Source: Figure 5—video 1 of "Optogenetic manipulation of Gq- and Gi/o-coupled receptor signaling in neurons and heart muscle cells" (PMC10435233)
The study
The authors express light-sensitive animal opsins that couple to G proteins in neurons or heart muscle cells of living zebrafish larvae, shine light of chosen wavelengths on them, and test what this does to cell signalling, movement and the heart.

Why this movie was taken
It is part of the experiments on sustained illumination of the heart. A 4-day-old transgenic larva, anaesthetised briefly and embedded in agarose, expresses in its heart muscle cells mosquito Opn3 (MosOpn3, a Gi/o-coupled opsin) and the calcium sensor GCaMP6s (grey, brighter when calcium rises). The heart area is lit continuously with 470–495 nm light (0.5 mW/mm²; blue label). The same light stimulates the opsin and excites GCaMP6s, whose emission is collected at 510–550 nm, so there is no GCaMP6s recording without opsin stimulation. Single panel, CCD camera on a fluorescence microscope, acquired at 9 frames per second. The printed clock runs from 0.1 s to about 80 s. No scale bar.

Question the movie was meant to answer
Do heart calcium and heart beating change during continuous illumination of MosOpn3, and if so, how and when?

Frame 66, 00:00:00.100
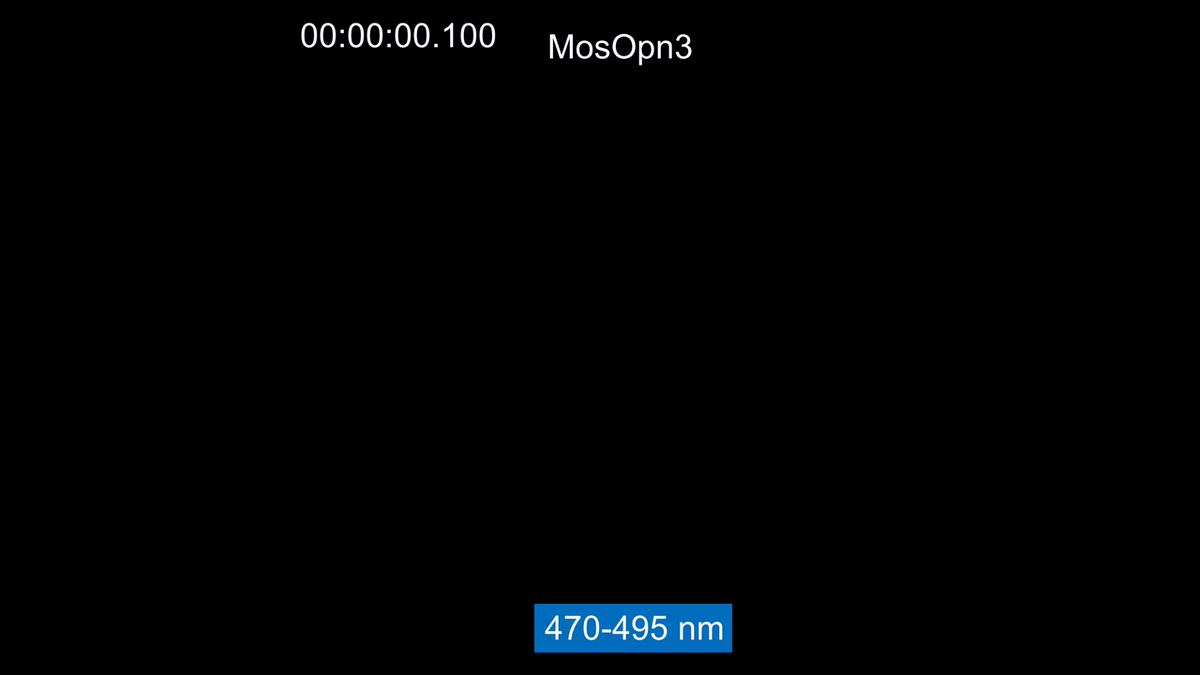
The heart of a 4-day-old zebrafish larva is a two-chambered pump whose muscle cells are electrically coupled. Pacemaker cells at the venous inlet normally fire spontaneously, and the action potential spreads through gap junctions across the atrium, slows at the atrioventricular canal, then sweeps the ventricle. In each cell it opens L-type calcium channels, and the calcium rise drives contraction, so GCaMP6s should brighten with each beat, typically two to three times a second at this age. GCaMP6s decays slowly, so it blurs the fastest part of each transient.

MosOpn3 gives these cells a light-operated version of the brake the vagus nerve applies through muscarinic M2 receptors. Activated Gi/o should lower cAMP, and its released Gβγ can open GIRK potassium channels, hyperpolarizing pacemaker and working muscle. The experiment asks whether sustained light therefore quiets calcium and beating, and whether that effect lasts.

At present the heart's state cannot be read: no chamber is visible, even though the light label is shown. Resting GCaMP6s and tissue autofluorescence should leave some signal, so excitation probably has not reached the heart yet. The darkness is not evidence of low calcium or arrest, and no unstimulated calcium baseline will be available.

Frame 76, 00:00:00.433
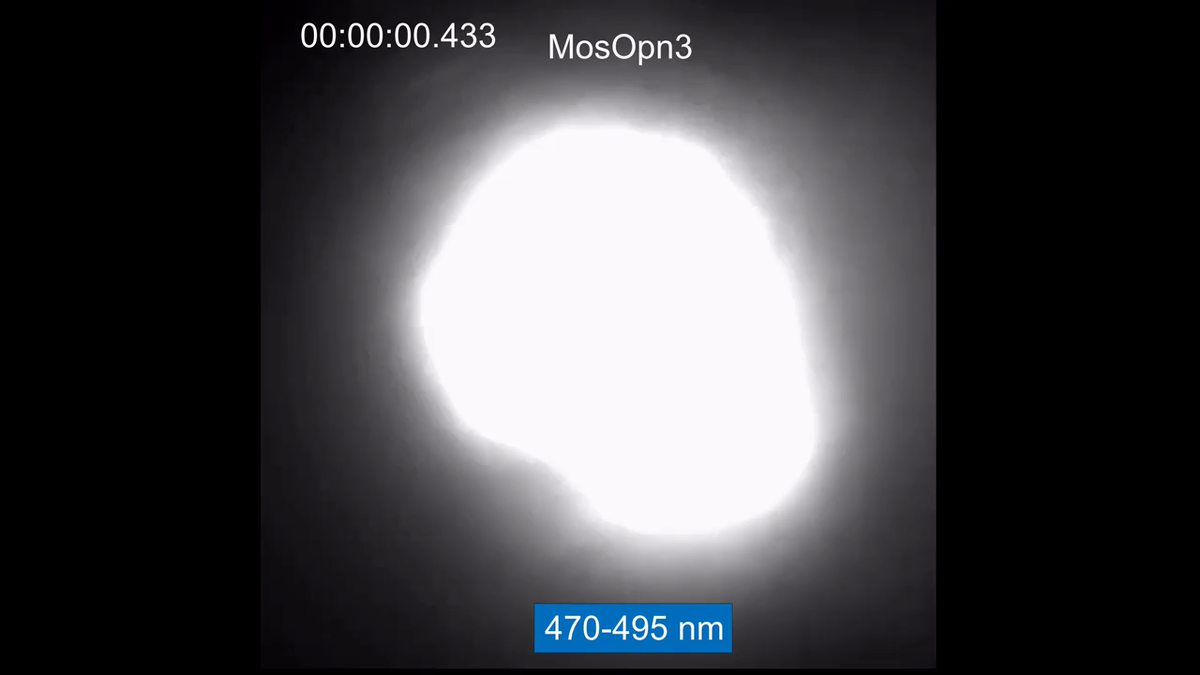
The heart muscle cells now report their calcium for the first time, and this frame is the nearest thing to a pre-stimulus state the experiment can offer. The whole heart goes from dark to saturating GCaMP6s fluorescence between 0.27 and 0.43 s. That jump supports the earlier reading that excitation had not yet arrived; it marks light onset, not a calcium surge.

The same photons have just begun converting MosOpn3 to its active form. In hearts generally, Gβγ needs roughly a hundred to several hundred milliseconds to open GIRK channels, and cAMP falls more slowly, so the brake has probably barely engaged. The bright signal then likely reflects calcium built up by spontaneous beating before the light, with slow GCaMP6s decay keeping the sensor partly loaded between beats. Saturation hides the transients and the chamber boundary, although the notch in the outline may mark where atrium and ventricle meet. One frame cannot show whether the heart is beating.

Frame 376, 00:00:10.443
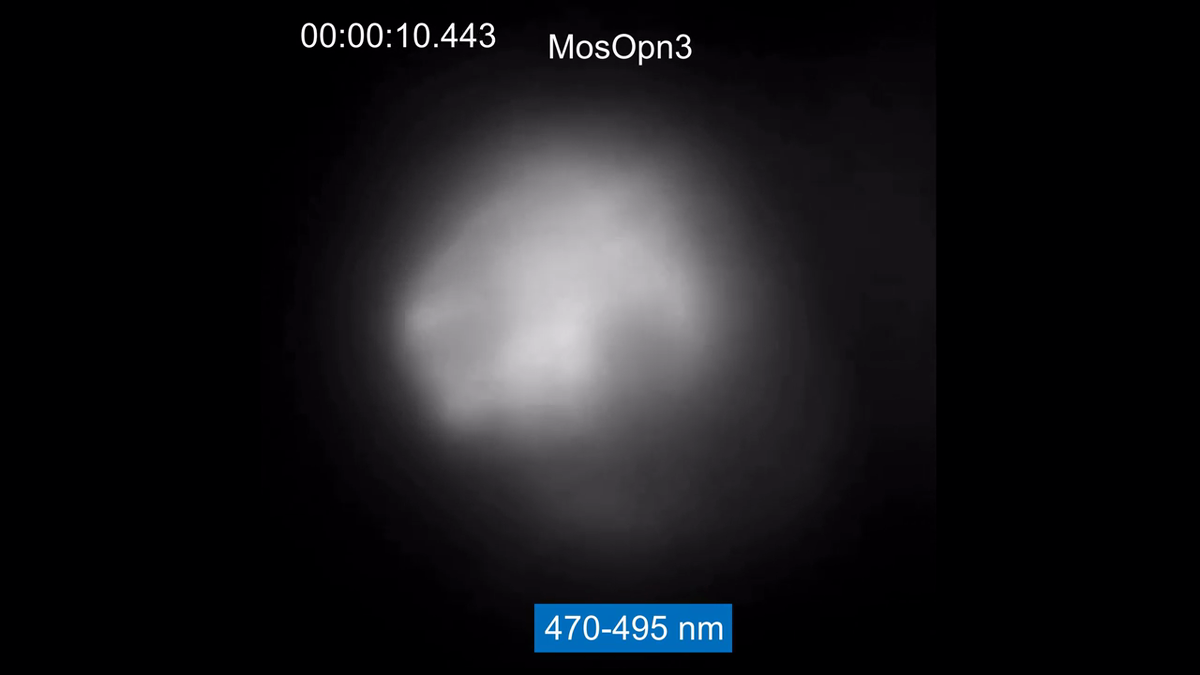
The heart keeps beating under the light; it has not been arrested. As soon as the GCaMP6s signal drops out of saturation, at about 2.5 s, calcium in the compact, brighter chamber rises and falls with every beat, by roughly 15% of its level, and the fainter, larger chamber pulses too. The rhythm runs at about 2.5 beats per second over the first 7 s and at about 2.2 by 10 s, so pacemaker firing is slowing only slightly. The brighter, drawn-in compact chamber at 10.4 s is simply one of these beats: its edge beside the junction moves inward when its calcium peaks and outward as calcium falls, which is calcium driving contraction.

Underneath the beats the mean signal falls steeply, first visibly in the larger chamber, then in the compact one as saturation clears, and levels off by about 8 s. MosOpn3 could contribute by lowering cAMP and so L-type calcium entry, and a slower rhythm loads this slow sensor less, but early bleaching would look similar, and this interval cannot separate them.

A Gi/o brake that mainly opened GIRK channels should act fast: in mouse stem-cell cardiomyocytes a Gi-coupled cone opsin reached its full effect within about 0.8 s [PMC8721037]. Here inhibition is at most partial after 10 s. MosOpn3 absorbs best near 500 nm and is bistable [PMC9441228], so steady light may hold only part of it active.

The notch seen earlier does mark the chamber junction, but which chamber is the atrium is not settled; the thicker ventricle is usually the brighter one.

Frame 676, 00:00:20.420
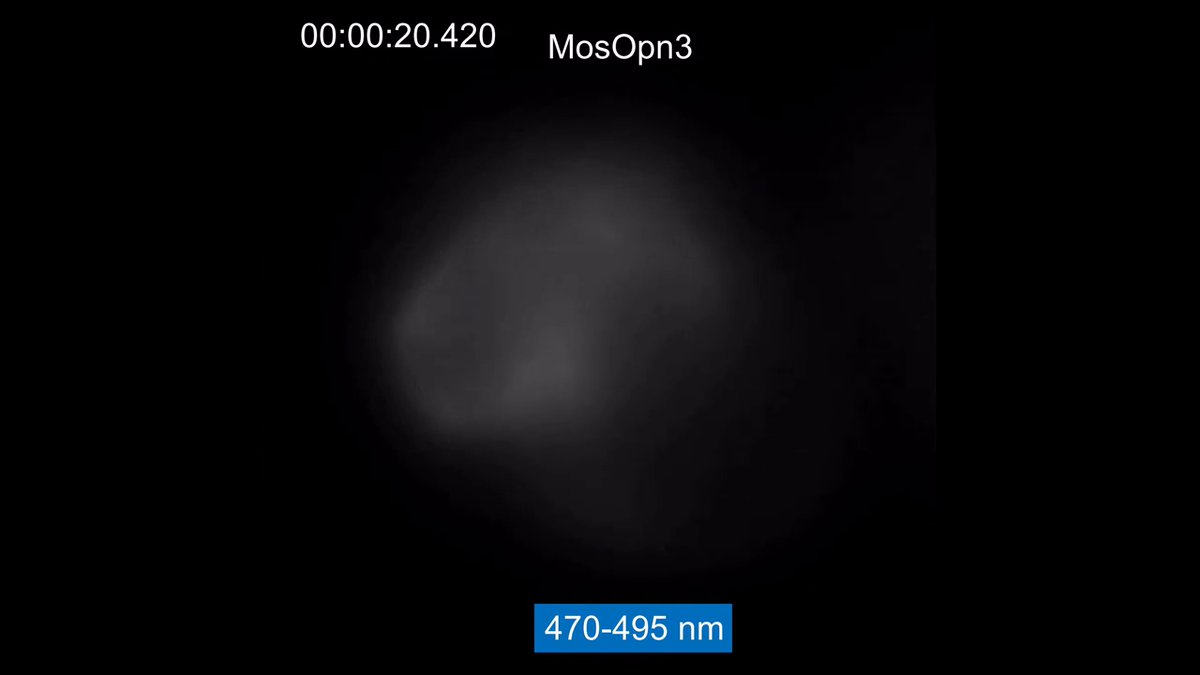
The heart slows and then stops: this is the arrest the experiment was looking for, and it comes almost 19 s after the light began. Beats continue at first at about 2.1 per second, at 1.8 between 13 and 19 s, with the last gaps stretched to about 0.67 s. The calcium swing of each beat becomes larger relative to the level between beats, as expected when the muscle has longer to clear calcium. Pacemaker cells are probably depolarizing ever more slowly against the Gi/o brake, through GIRK current, falling cAMP, or both.

The last beat peaks at about 18.8 s. After it no further rise interrupts the fall, and GCaMP6s in both chambers drops to half in about 0.8 s, reaching about 40% of its last peak by 20.4 s. The surrounding haze falls with it because it is scattered light from the same muscle. The simplest reading is that SERCA and sodium–calcium exchange empty the cytosol of calcium that beating had kept topped up, with the sensor's own slow unloading stretching the curve. A dimmer lamp could lower the signal, but it would not abolish the beats.

The gradual slowing before the stop argues for an inhibition that builds up over seconds, rather than one that switched on with the light.

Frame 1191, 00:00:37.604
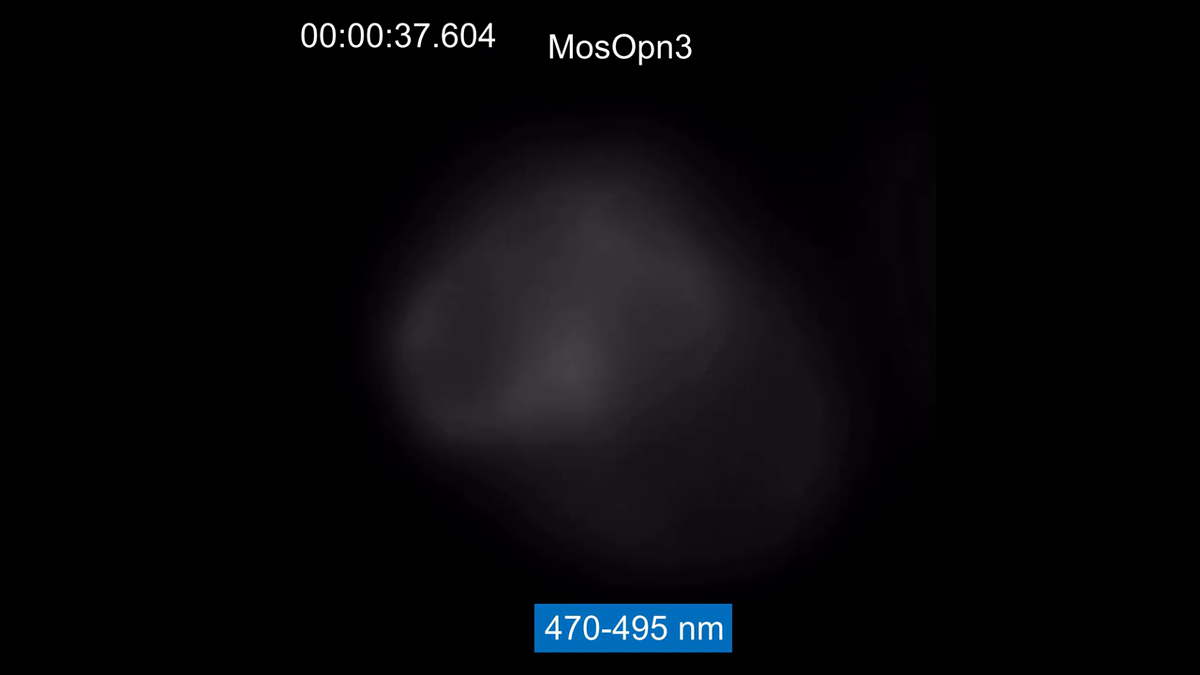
The heart muscle stays arrested and relaxed until 37.6 s, a pause of nearly 19 s from its last beat. GCaMP6s falls through 29 s and then runs almost flat, and neither calcium nor the chamber walls show any beat. SERCA and sodium–calcium exchange have cleared the calcium with no new entry, so this is a sustained diastolic arrest with low calcium, consistent with pacemaker cells held below threshold by GIRK current and low cAMP. A depolarizing block would be expected to leave calcium high: in zebrafish hearts a depolarizing channelrhodopsin raises GCaMP6s, whereas the anion channel GtACR1 lowers it [PMC10435232].

At 37.6 s, with the light still on, the heart fires. Calcium in the compact chamber more than doubles between one sample and the next, and the larger chamber reappears from near darkness in the same step. A jump completed within 0.17 s is an action potential spreading through gap junctions and opening L-type channels, not a slow leak of calcium; bleaching could only lower the signal, and a lamp change would not spare the compact chamber while lifting the larger one above its 20.4 s level.

Pacemaker or escape cells have therefore reached threshold against the brake. Both chambers rise within one sample, so this beat does not show where it began, and one beat does not establish a rhythm.

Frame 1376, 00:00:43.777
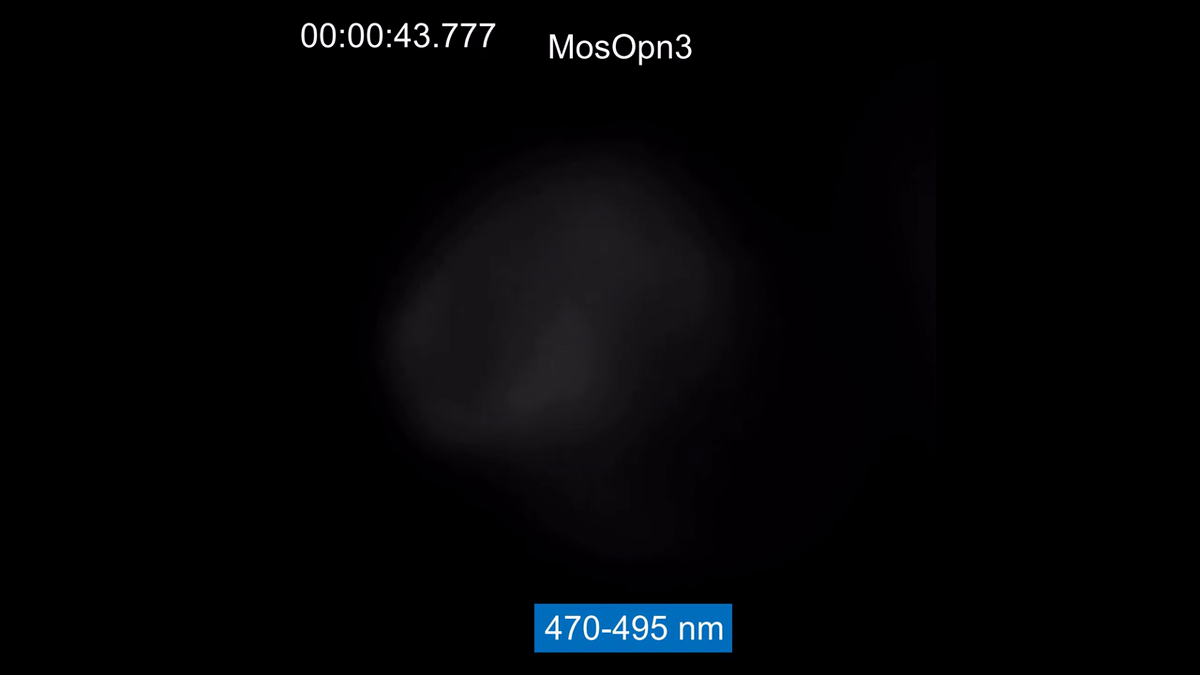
The beat at 37.6 s stands alone, and the muscle sinks back to its low-calcium resting state under continuing light. GCaMP6s in the compact chamber loses half of its rise in about 0.7 s, is nearly back to its resting level by 40.6 s and stays flat through 43.6 s. The larger chamber fades below what the display can show, so its disappearance does not prove that it clears calcium sooner. Beating at two to three times a second would have reloaded this slow sensor a dozen times or more in those six seconds. This was a single escape beat, and the Gi/o brake still holds the pacemaker below threshold for most of the time.

At 43.8 s, about 6.2 s after the previous beat, calcium rises modestly in the compact chamber with almost no change in its neighbour. A rise confined to one chamber cannot be a lamp change. It is probably the start of another action potential, caught as it crosses the compact chamber and before it reaches the larger one, although an early rise in the dim larger chamber could be hidden by the display floor.

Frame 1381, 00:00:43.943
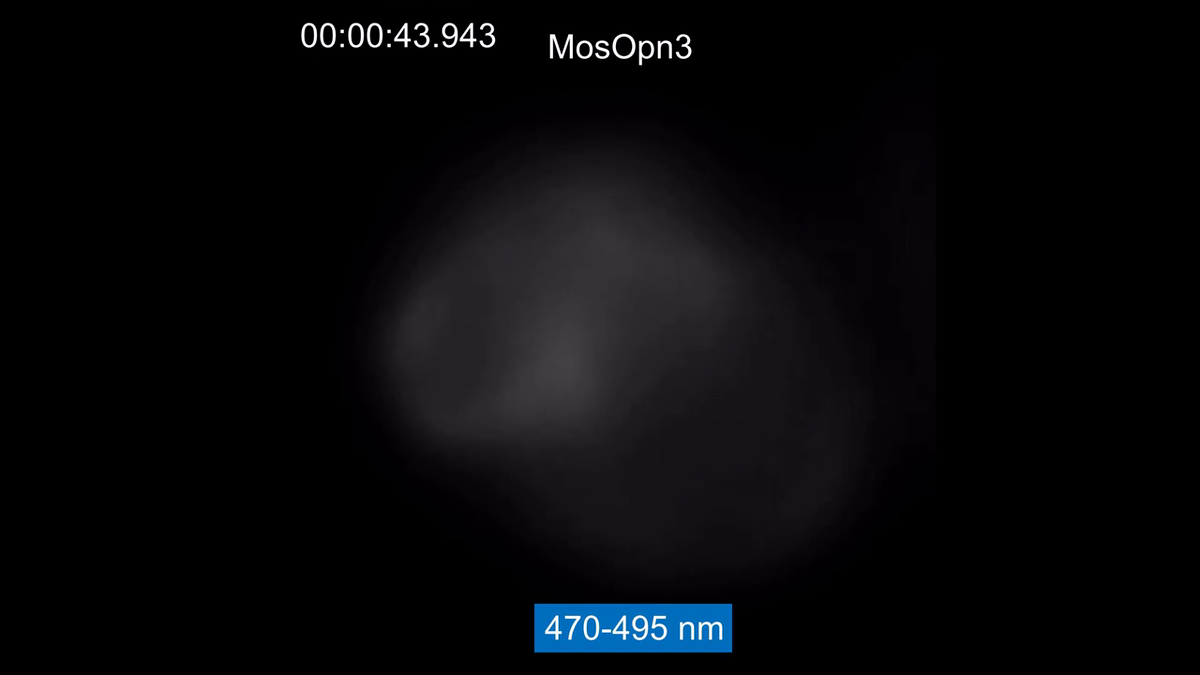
The heart muscle is firing again: the small calcium rise at 43.8 s was the leading edge of a transient that now involves both chambers. Within 0.17 s GCaMP6s brightens strongly in the compact chamber, to the same height as in the beat at 37.6 s, and the larger one reappears from near darkness. An action potential spreading through gap junctions and opening L-type channels fits this speed; gradual relief of the Gi/o brake alone would not. The equal height suggests that each beat is all-or-none, so the brake is acting on how often the heart fires more than on how much calcium each beat brings in.

The compact chamber leads by less than about 0.2 s. In zebrafish hearts excitation normally starts in the atrium, pauses at the atrioventricular canal and then crosses the ventricle [PMC4161048]. The compact chamber may therefore be the atrium, despite its brightness; or, if it is the ventricle, the beat may have started there, since the ventricle can pace itself by 4 days [PMC4161048]. The larger chamber also seemed to lag while the heart was still beating before the arrest, so the order is not clearly peculiar to escape beats. Pacemaker or escape cells can reach threshold under continuing light, but two beats 6 s apart are not a restored rhythm.

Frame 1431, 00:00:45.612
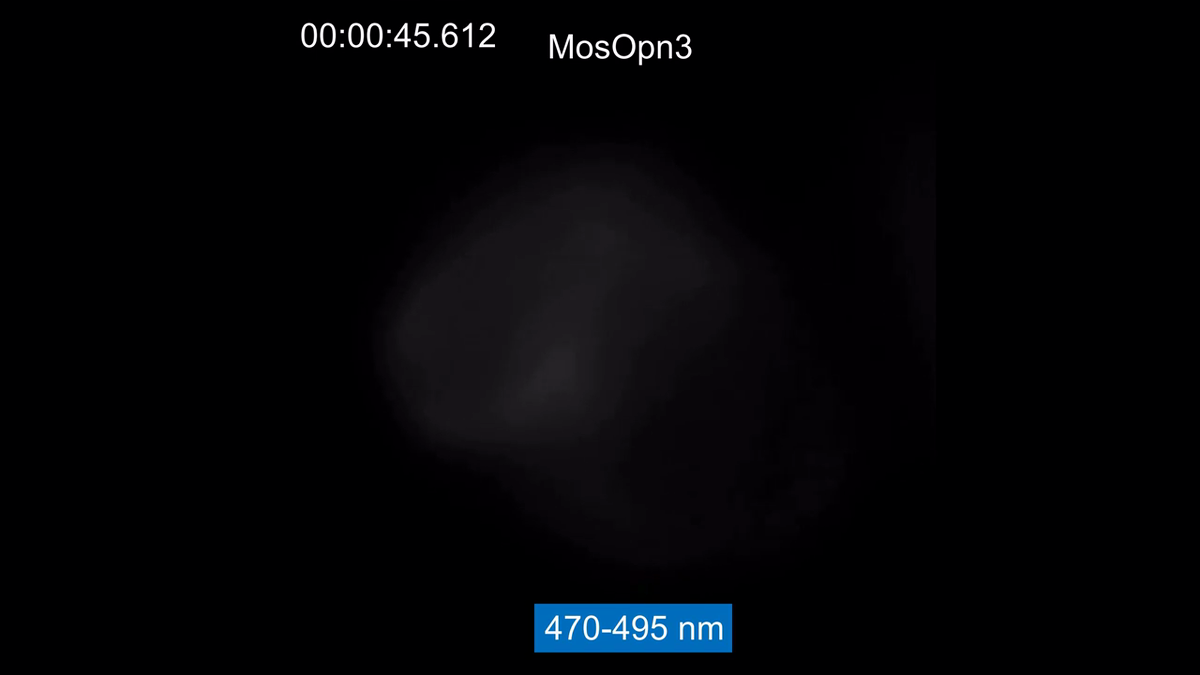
The heart muscle fires once and then rests: the transient at 43.9 s has no successor, and both chambers return toward low calcium while the light stays on. GCaMP6s in the compact chamber loses half of its rise in about 0.7 s, then falls more slowly, following nearly the same course as after the beat at 37.6 s. SERCA and sodium–calcium exchange probably do the clearing, although slow calcium release by GCaMP6s likely stretches the decay. The larger chamber fades toward the display's dark limit, so how fast it clears compared with its neighbour cannot be judged from its disappearance; the compact chamber keeps a residue beside the chamber junction.

No new rise interrupts the fall for 1.7 s, whereas beating at the two or so beats per second seen before the arrest would have reloaded the sensor several times. The heart is therefore producing isolated beats. Pacemaker cells probably reach threshold only occasionally against persistent GIRK current and low cAMP.

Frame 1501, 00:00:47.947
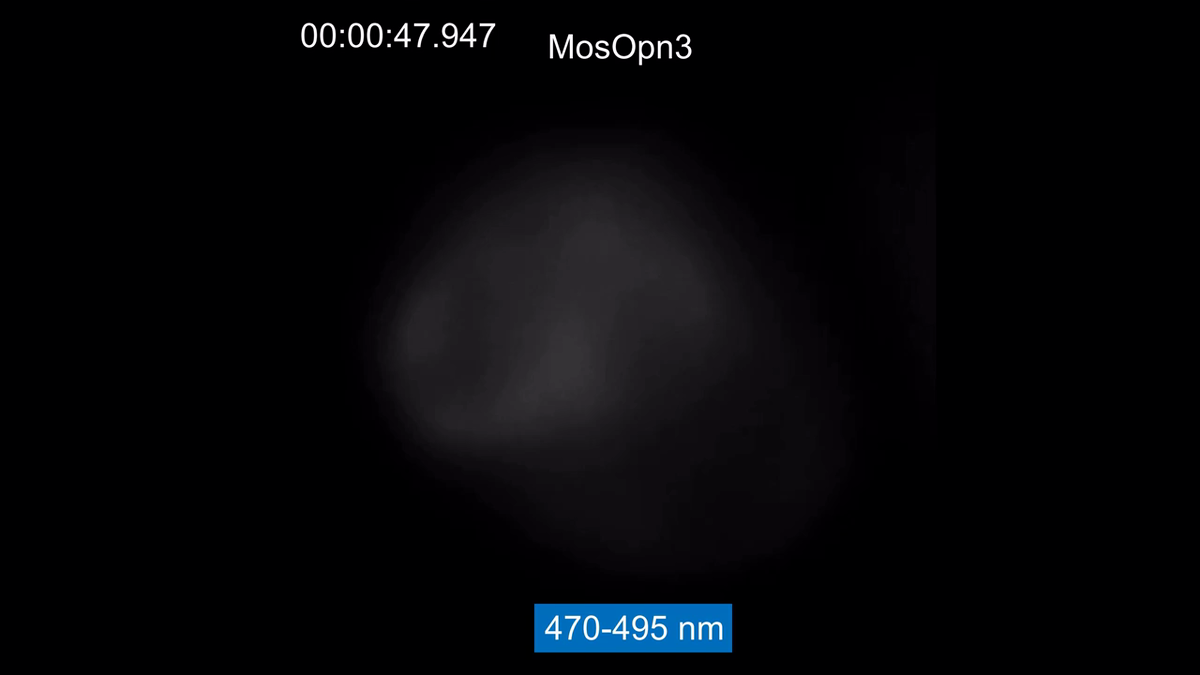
The heart muscle rests for about two more seconds and then fires again under continuing light. GCaMP6s stays low and nearly flat through 47.8 s, so calcium clearance has approached its floor. One sample later, at 47.9 s, the compact chamber has almost doubled its signal, and the larger chamber is rising but only partly. That abrupt step fits a new action potential opening L-type channels, rather than a slow leak of calcium or gradual relief of the Gi/o brake.

This beat follows the previous one by about 4.2 s, and that one followed the first by about 6.2 s. The events are recurring, far below the earlier rate of about two per second, and the wait has shortened once. Pacemaker or escape cells probably need seconds to depolarize to threshold against GIRK current and low cAMP; a slowly waning inhibition could shorten that climb, but two intervals are only a hint.

The compact chamber again leads, so either it is the atrium or the beat starts in the ventricle; the chamber labels remain open.

